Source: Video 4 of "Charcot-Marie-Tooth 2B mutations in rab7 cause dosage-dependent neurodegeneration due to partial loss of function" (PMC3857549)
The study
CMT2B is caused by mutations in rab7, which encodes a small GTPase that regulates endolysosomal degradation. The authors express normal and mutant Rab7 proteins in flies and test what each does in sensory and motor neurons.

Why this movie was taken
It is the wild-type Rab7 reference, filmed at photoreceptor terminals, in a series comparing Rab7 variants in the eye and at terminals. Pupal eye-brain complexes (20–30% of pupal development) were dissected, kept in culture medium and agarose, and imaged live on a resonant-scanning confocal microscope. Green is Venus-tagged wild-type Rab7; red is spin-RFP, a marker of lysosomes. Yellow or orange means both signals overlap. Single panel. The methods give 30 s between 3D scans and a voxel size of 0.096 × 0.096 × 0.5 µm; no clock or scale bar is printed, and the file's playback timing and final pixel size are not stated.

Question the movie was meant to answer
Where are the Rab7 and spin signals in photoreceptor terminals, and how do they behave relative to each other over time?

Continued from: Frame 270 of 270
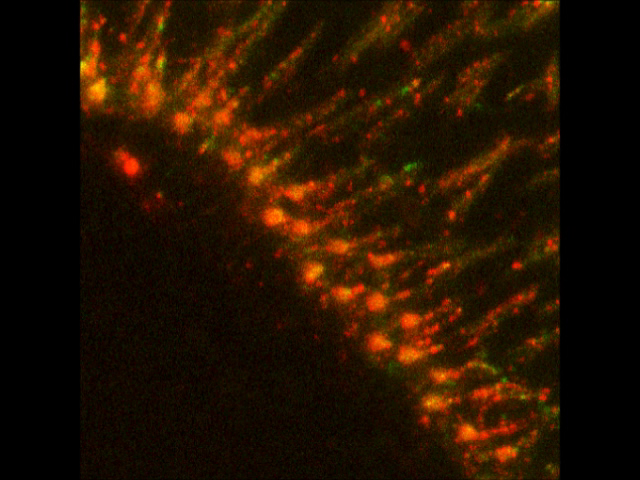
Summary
Photoreceptors concentrate late endosomal and lysosomal membrane in their terminals, while smaller compartments rearrange along the axon shafts. The file holds 60 distinct scans, each for four or five frames, so at 30 s each the movie covers about 29.5 min. Terminals kept joint Rab7 and spin pools throughout, though their outlines changed and one opened into small spin bodies near frame 186 (about 20 min). In the shafts, spin puncta and brief streaks changed from scan to scan, as expected of lysosomes moving along microtubules and pausing. Most Rab7-rich bodies lingered more, but a few moved: one passed a paused spin cluster in an upper shaft between frames 55 and 64 (6–7 min). The brightest Rab7 body was round at first, rod-shaped by frame 19 (about 2 min), and crept slowly up its shaft. It overlapped spin for two scans around frames 195–203 (about 22 min), then shrank to about half its length by frame 217 (24 min) and stayed short and spin-poor. A small mixed Rab7-spin spot in another shaft gained spin near frame 244 (27 min) and kept it to the end.

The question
The movie answers this partly. Location is clear: both markers overlap in nearly every terminal, while shafts contain weak, diffuse Rab7, spin-rich puncta and a few Rab7-rich or mixed bodies (frames 1, 51, 186, 270). Over time, the terminal overlap persists. In the shafts the markers are only partly coupled: between successive scans the fine pattern of Rab7 is better preserved than that of spin (correlation about 0.61 against 0.49), while in terminals the two are equally stable (about 0.79 and 0.78). Contacts come and go, notably around frames 24 and 199, but some mixed spots last for many scans (frames 91–123 in a lower shaft; 186–270 in an upper one). Whether both proteins share membranes, fuse or travel on the same carriers is not settled, because terminals are crowded and most puncta cannot be followed reliably between scans.

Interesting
1. A Rab7-rich, spin-poor body lasts the whole movie, yet shortens by half after meeting spin. It could be a late endosome or cluster held before lysosomal fusion, part of which then fused, or a product of Rab7 overexpression. Its persistence and shortening are fairly certain; its identity and the role of the contact are not. Endogenously tagged Rab7, a cargo tracer, an acidity probe and electron microscopy would test this.

2. The terminals' balance shifts from Rab7 toward spin: Rab7 signal falls by about 37% and spin by about 14%. Rab7 falls by a similar share, about 34%, in the shafts, and the terminals in the V162M movie also lose Rab7 signal faster than spin, so faster Venus bleaching is the likelier cause than Rab7 release as lysosomes mature. Ratio measurements with swapped fluorophores and photobleaching recovery would separate these.

3. Spin forms a lasting file in a lower shaft, thin and nearly continuous by about frame 91, beaded at times, divided by 253 and rejoined by 270. It could be a tubular lysosome or lysosomes packed in a narrow axon. The structure is clear, its continuity uncertain. Super-resolution imaging, or photobleaching part of it, would show whether its membrane is continuous.

